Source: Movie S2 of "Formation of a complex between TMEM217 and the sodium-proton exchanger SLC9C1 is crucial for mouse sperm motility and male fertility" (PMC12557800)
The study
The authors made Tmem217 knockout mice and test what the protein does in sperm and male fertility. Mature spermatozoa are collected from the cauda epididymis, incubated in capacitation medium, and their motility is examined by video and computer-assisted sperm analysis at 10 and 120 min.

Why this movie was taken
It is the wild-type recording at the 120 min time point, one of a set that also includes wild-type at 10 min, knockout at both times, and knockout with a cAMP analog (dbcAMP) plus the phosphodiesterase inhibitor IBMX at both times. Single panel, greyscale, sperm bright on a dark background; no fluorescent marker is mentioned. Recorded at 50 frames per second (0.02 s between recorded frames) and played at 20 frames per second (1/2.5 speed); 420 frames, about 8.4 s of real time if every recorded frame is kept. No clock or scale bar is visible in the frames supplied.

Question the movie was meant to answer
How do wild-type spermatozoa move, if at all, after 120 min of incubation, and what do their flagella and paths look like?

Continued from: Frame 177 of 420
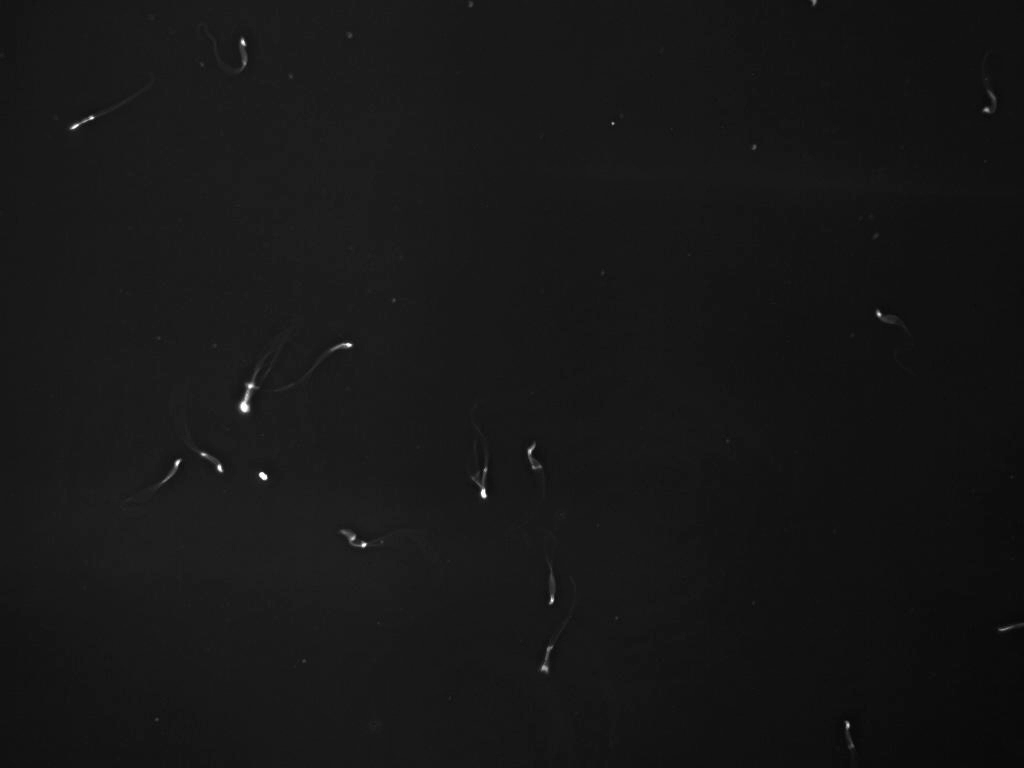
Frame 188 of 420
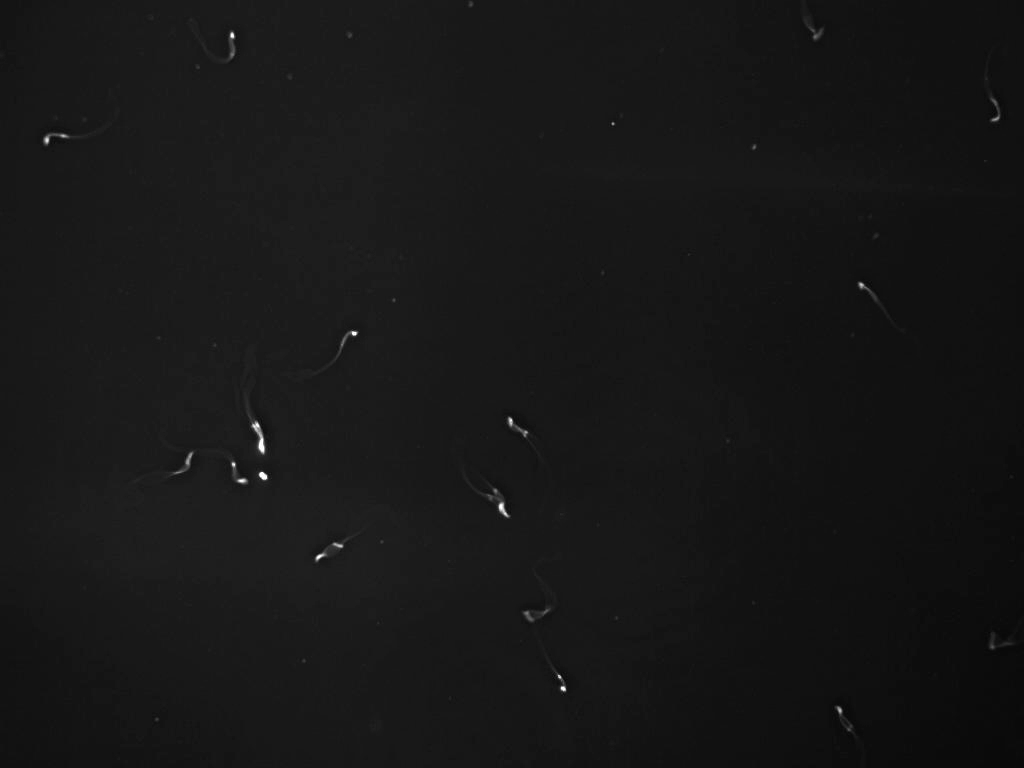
The wild-type sperm sustain two beat tempos side by side, and the slow one is now shown to repeat. The right-hand cell of the upper pair again goes from a deep U through an arch and a straighter shape, with its head swinging down, and returns to the U in about 0.22 s. Two successive cycles near 5 per second, with little gain, make this a repeating hyperactivated-like rhythm rather than a single sweep. Probably dynein activity switches sides later, allowing bends to grow larger.

The upper sperm of the lower pair folds toward the same side about every 0.08 to 0.1 s, yet gains about a third of a body length. The lower-middle sperm, hooking to one side about every 0.1 s, gains as much. Strong one-sided bending can therefore occur at the faster tempo and still carry a cell forward, so bias and slowing need not come together.

The brightest group continues anticlockwise and gains ground. The cell beside it stays nearly straight for about 0.06 s, then folds sharply by the end, near an immobile particle; contact cannot be excluded.

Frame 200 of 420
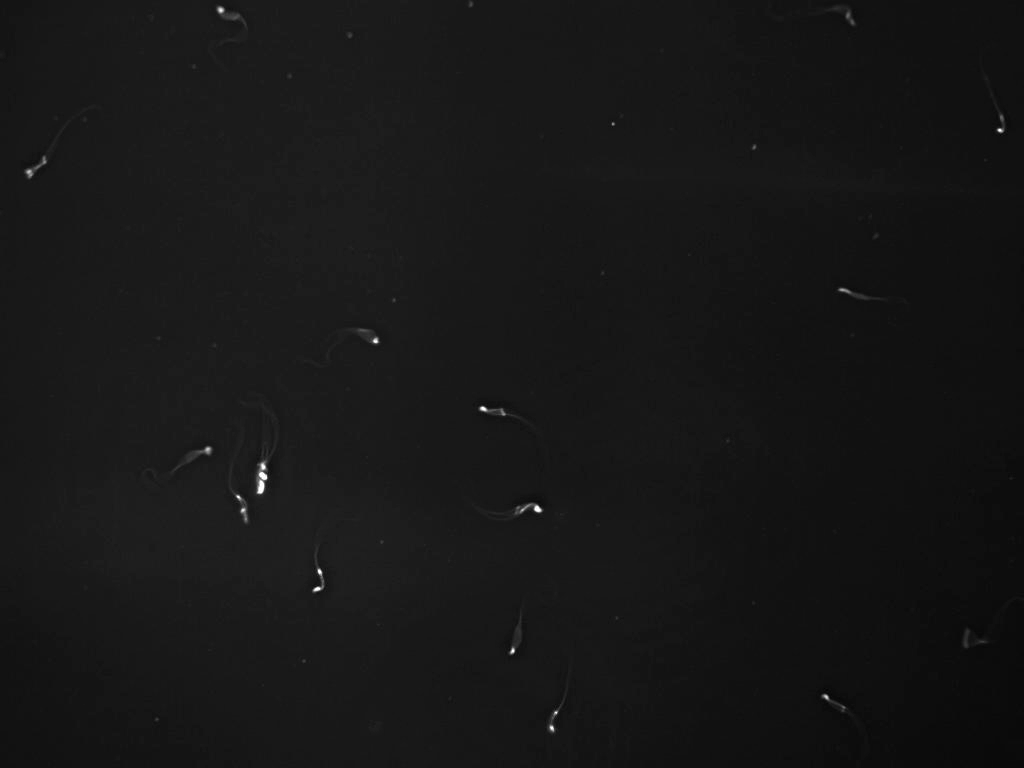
The wild-type sperm are converting deep bends into changes of heading. The cell beside the brightest group releases its fold within about 0.08 s, straightens roughly 65° clockwise of its former course, then swims on. Its fold therefore acted as a turn, and it did not stick to the particle. Reversible, calcium-biased dynein sliding would explain this, though calcium is not measured. The brightest group passes the particle without moving it, shifting from anticlockwise to clockwise, so contact could explain that reversal; alternating turns were already part of its course.

The right-hand cell of the upper pair loses its U-to-U rhythm: it swings anticlockwise with its head up, straightens, and hooks again near the edge. Its slow tempo was thus a phase and not a fixed property.

The two central units, the joined pair and the single circling sperm, both veer anticlockwise while separating. The upper cell of the lower pair still folds about every 0.08 s and again gains about a third of a body length.

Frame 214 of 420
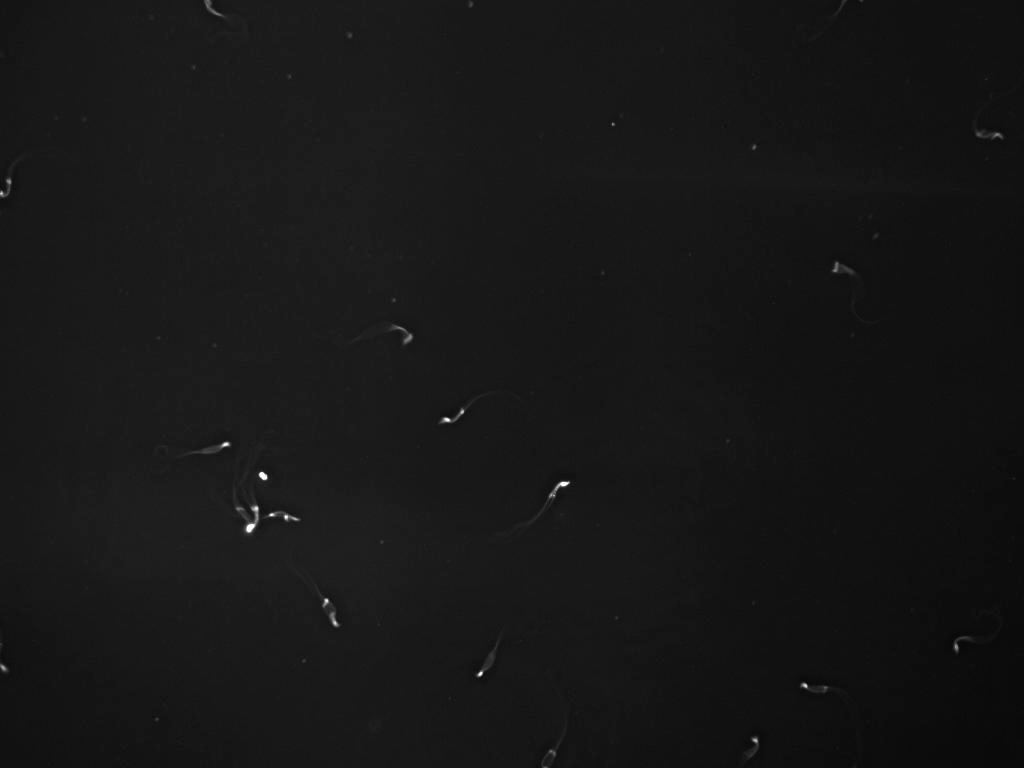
The wild-type sperm keep swimming and turning, and a heading set by one deep bend can be short-lived. The cell beside the brightest group folds again within about 0.1 s as they cross, then straightens roughly 90° anticlockwise and swims away. This undoes its previous clockwise turn. Such alternating turns would follow if the cell rolled between bends and so changed the side to which an asymmetric beat steers it, as other mouse sperm do (PMC4354980), but contact at the crossing could also have deflected it. They do not stick, and the group continues past its neighbour, its tails splaying again.

The lower-middle sperm hooks clockwise at its neck about every 0.1 s, yet advances while its course drifts anticlockwise. Bending further along the tail must therefore help steer it. The two central units, the joined pair and the single circling sperm, continue to veer anticlockwise as they separate, a steadier bias, whereas the sperm at the right pivots clockwise with little gain, as hyperactivated cells do.

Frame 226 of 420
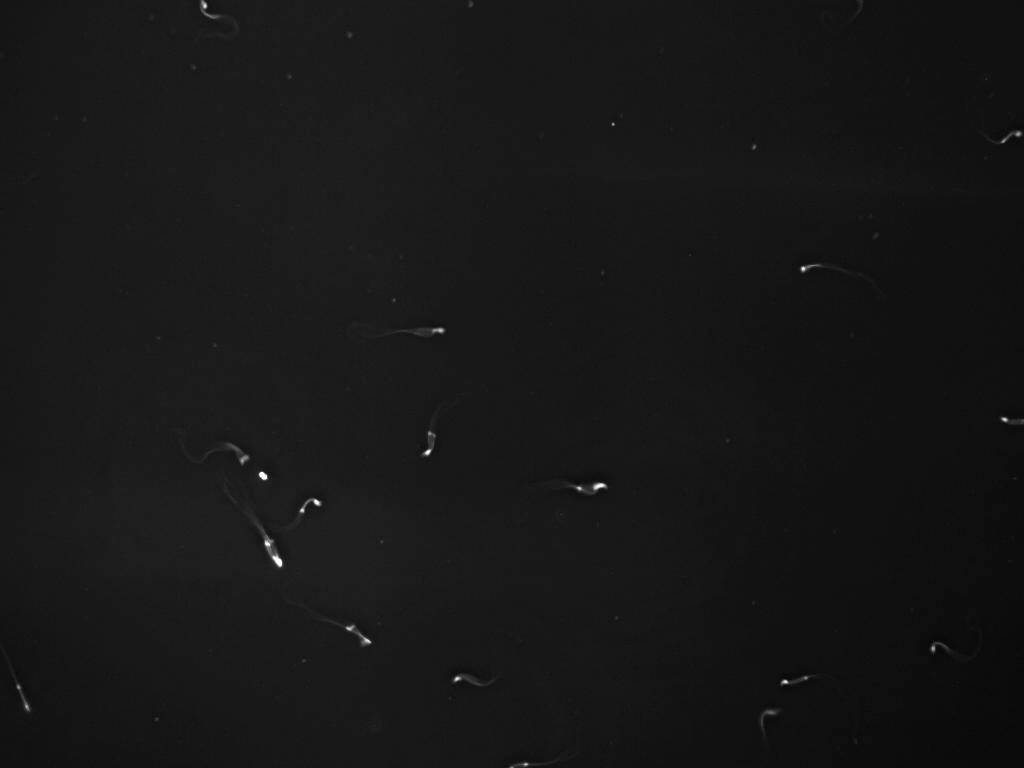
The wild-type sperm still travel and turn, and the hook at the neck tends to point away from the turn. The joined pair right of centre straightens briefly, then repeatedly cocks its heads anticlockwise while the whole unit swings clockwise onto a new heading. The lower-middle sperm does the mirror image, hooking clockwise about every 0.08 to 0.1 s as its body swings about 30° anticlockwise. Probably the longer, opposite curve farther along the flagellum sets the turn. The single sperm to the left of the pair keeps arcing anticlockwise, by roughly 40°, while advancing, so its bias is steady.

The upper-central sperm reverses its curvature and gains about a quarter of a visible body length along a nearly unchanged heading. Deep bends alternating in direction can thus largely cancel as steering, whether or not the cell is hyperactivated.

The brightest group swims on with little change of course as its tails draw together. Its crossing partner gains about a quarter of a body length and ends hooked.

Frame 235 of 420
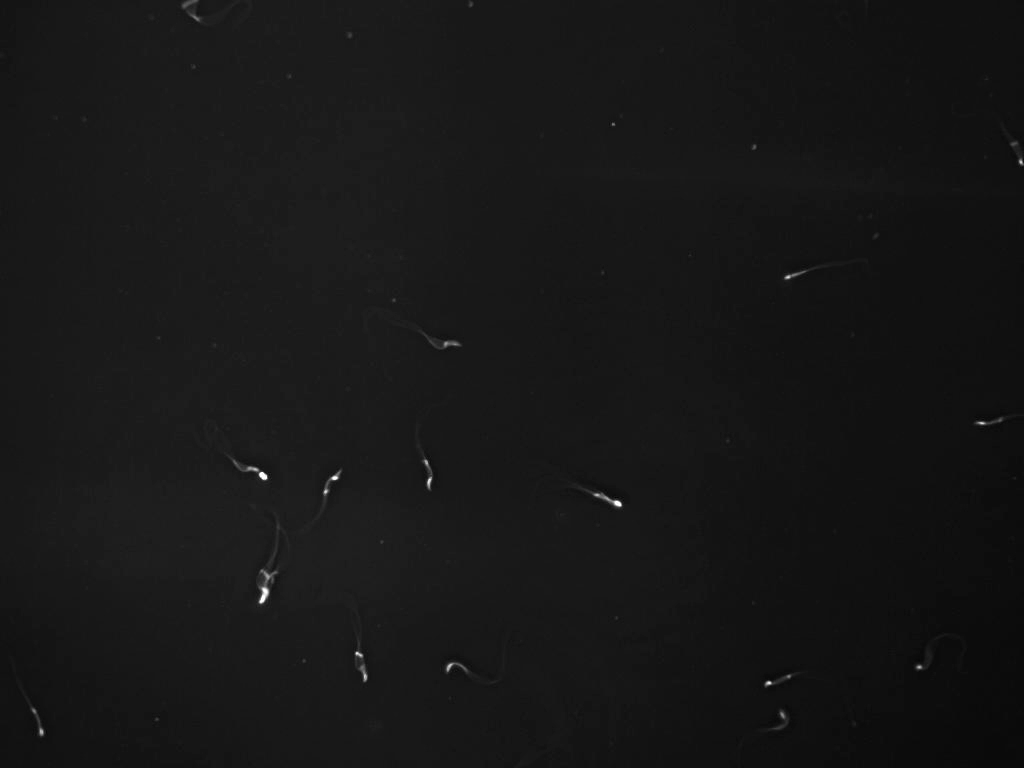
The wild-type sperm keep bending the neck repeatedly to one side, mostly opposite to the turn. The joined pair cocks its heads anticlockwise twice yet swings roughly 25° clockwise. The sperm below the brightest group has switched its hook from clockwise to anticlockwise, and its body now turns about 45° or more clockwise instead of anticlockwise. A roll about the long axis would reverse hook and turn together in just this way, though the roll is not seen. The upper-central sperm hooks clockwise about every 0.1 s while its course hardly changes.

The arched sperm at bottom centre keeps bending about every 0.1 s and swings roughly 60° clockwise for little gain, as hyperactivated cells do. So reorientation without progress does not need a slow beat. The brightest group veers clockwise as its tails splay again, and its former crossing partner releases its hook and advances about a third of a body length.

The sperm at the immobile particle brings its head up to it and stalls while still beating; brief adhesion or obstruction is possible.

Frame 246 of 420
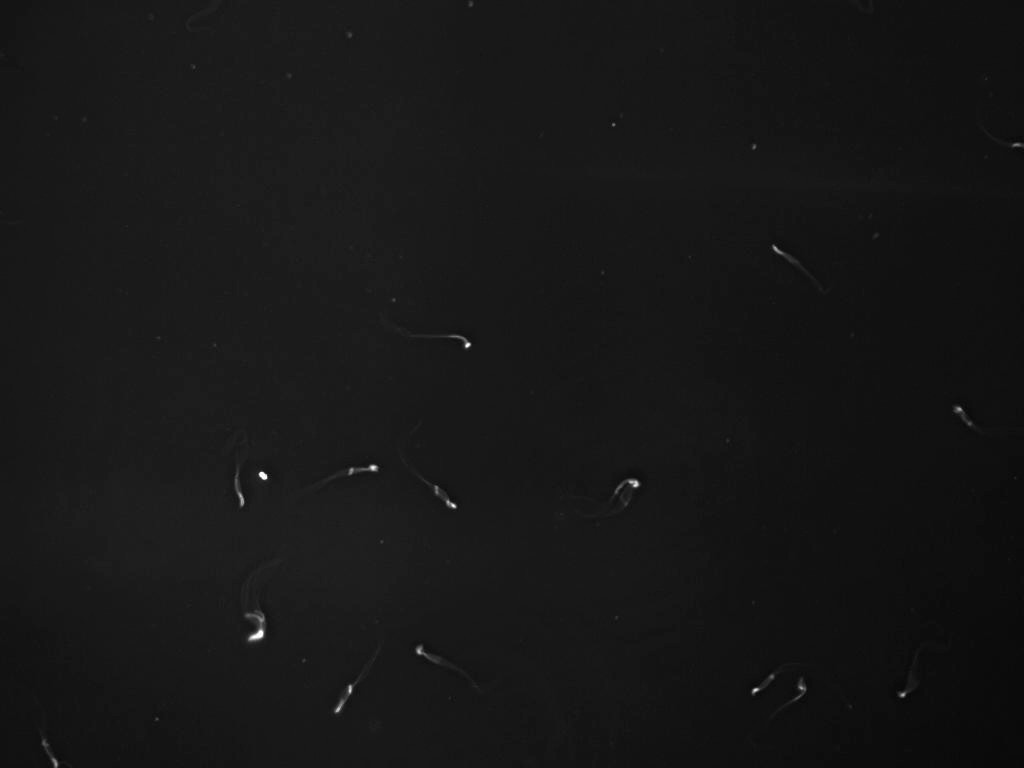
The wild-type sperm keep turning deep strokes into new headings, and the one that reached the immobile particle frees itself. Its neck bends within about 0.04 s, and it ends beside the particle, swinging roughly 60° clockwise. In pig sperm, hyperactivation is sufficient for release from oviduct glycans (PMC9019019); brief obstruction could equally explain this stall.

Progress changes within cells even when tempo does not. The bottom-centre sperm still folds about every 0.1 s but now gains a quarter of a body length while turning clockwise. The upper-central one instead hooks both ways over about 0.14 s with little gain, so its earlier one-sided bias was not fixed. Shifting calcium or pH could alter dynein bias this way, but neither is measured.

The brightest group shows three nearly parallel, straight tails behind its shared heads, then fans and hooks them as it advances and turns anticlockwise. Three separate flagella held at the head, each bending on its own, explain this better than one blurred stroke.

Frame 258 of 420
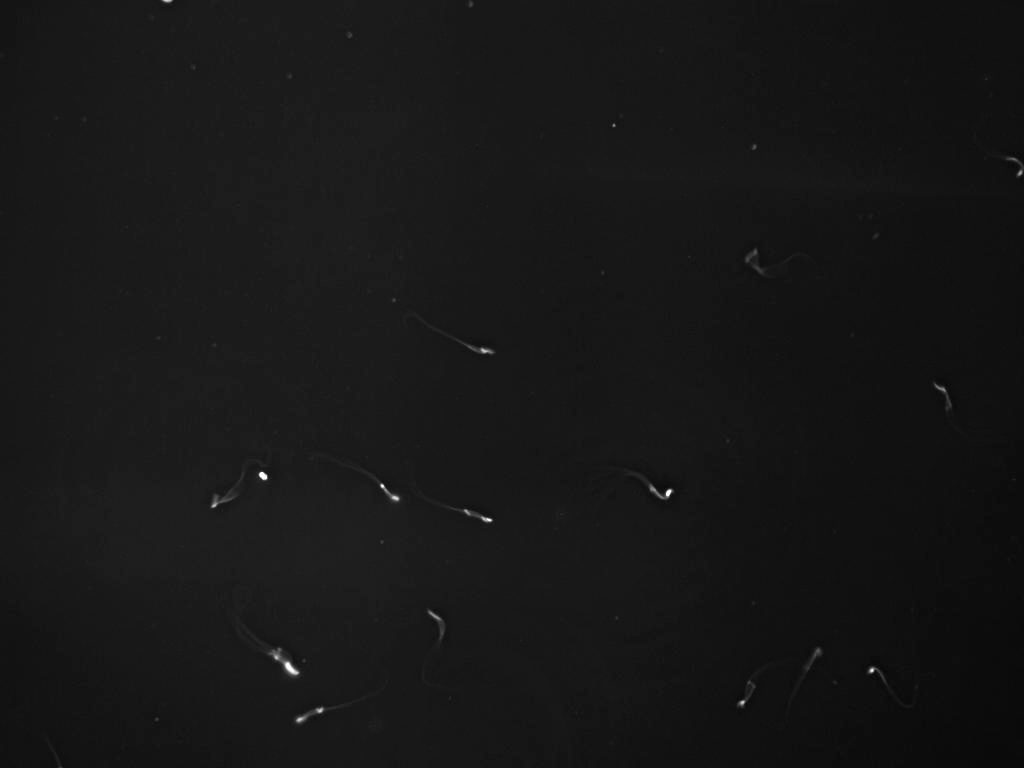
The brightest object keeps swimming as one unit made of several sperm stuck together at the head. At least three tails can be traced in many of these frames, even as their curves change, whereas blur from one stroke should come and go, and the unit scatters two to three times as much light as nearby single cells. It advances nearly half a visible body length, turning anticlockwise by about 40°, so several axonemes probably contribute thrust. The splaying and closing of its midpieces is then relative motion between cells.

The other wild-type sperm keep mixing travel with reorientation. Of the central neighbours, the right-hand one stays almost straight as it advances while drifting anticlockwise; the left-hand one cocks its head anticlockwise, then straightens about 45° clockwise. The lower-central cell alternates deep bends with straighter shapes about every 0.08 s while turning clockwise, consistent with asymmetric dynein activity.

The sperm by the immobile particle still beats but gains little, with its distal tail close by. Its release may be incomplete, although hyperactivated-like turning would look similar.

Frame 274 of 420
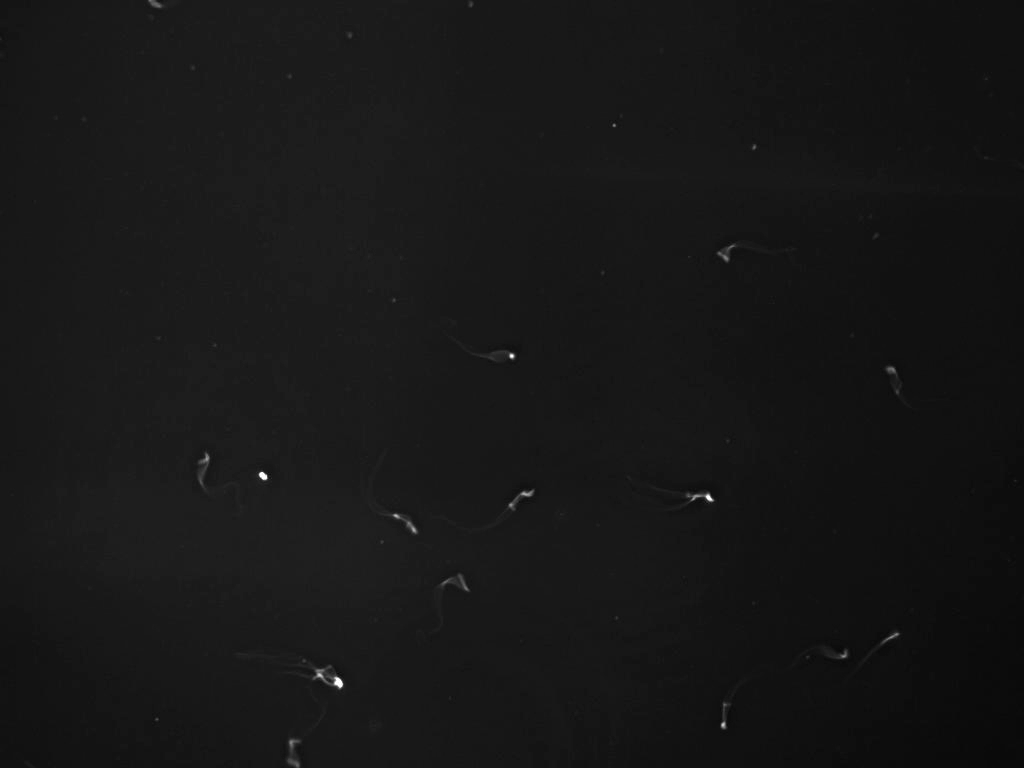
The joined group keeps swimming as one unit: over 0.32 s it advances about half a visible body length with little change of heading. Its midpieces separate into an open loop, close together, then splay again while the heads stay in contact. This supports independently bending axonemes joined at the head. The bright unit right of centre also shows two diverging tails in several frames, so it is probably a pair.

The sperm by the immobile particle swings its head clockwise by more than 90° and its visible tail now curls clear. It was therefore released, and its deep bends mainly reorient it. At lower right, another cell opens a deep hook into a nearly straight flagellum facing a new direction, consistent with asymmetric, hyperactivated dynein activity. Of the central neighbours, the right-hand one arcs anticlockwise by about 45° as it advances. The left-hand one first swings clockwise, then folds and turns back anticlockwise by the end, so one cell holds its steering bias while the other alternates.

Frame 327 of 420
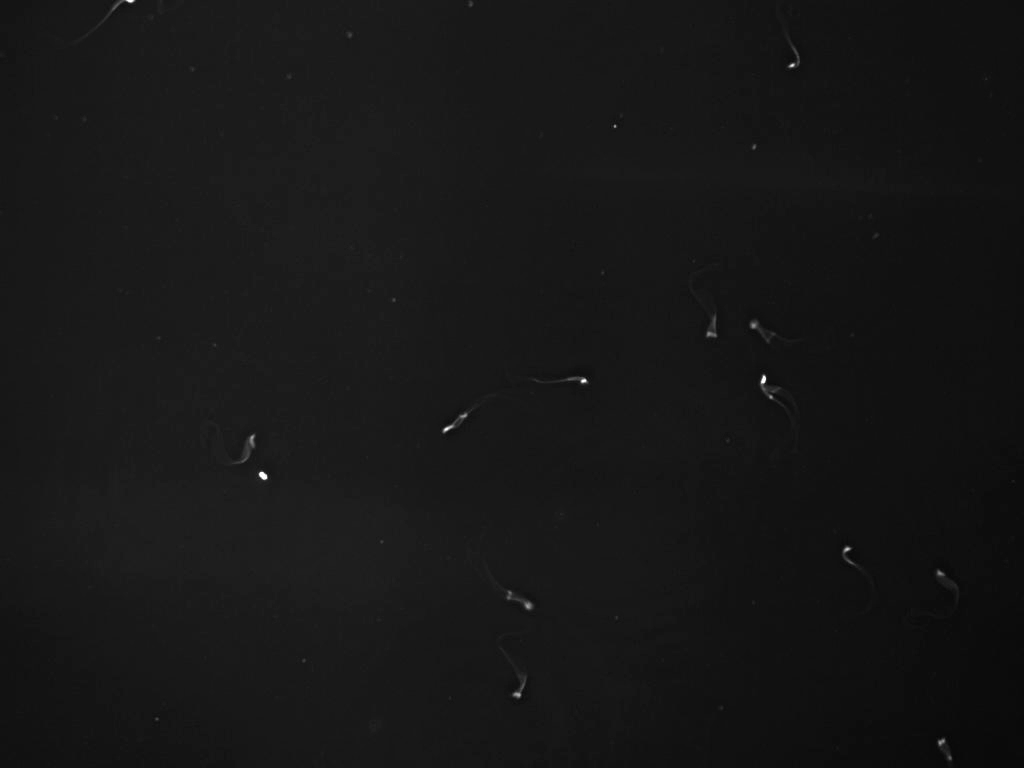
The wild-type sperm keep swimming, and over 1.06 s sustained steering shows more clearly than single bends. The right-hand cell of the central pair sweeps anticlockwise through about 180° in a smooth arc and swims back past its starting region. With the turning already seen, it has now circled anticlockwise for over 3 s, about one and a half turns. A persistent one-sided bias in axonemal sliding, in a cell that does not roll, would produce this. The upper-central sperm instead keeps roughly one heading, alternating folded and straight shapes while gaining less than a body length, so its bends largely cancel.

The left-hand neighbour comes up behind the lower-central cell without sticking. It zigzags, turning alternately clockwise and anticlockwise around a nearly constant course, while the lower-central cell veers clockwise by more than 90°. The sperm by the immobile particle swings from pointing away to nearly facing it, then turns back by about 90° with little net travel. That confirms it is free and fits hyperactivated reorientation.

The joined group veers clockwise and leaves. The joined pair right of centre again shows two diverging tails after travelling over a body length.

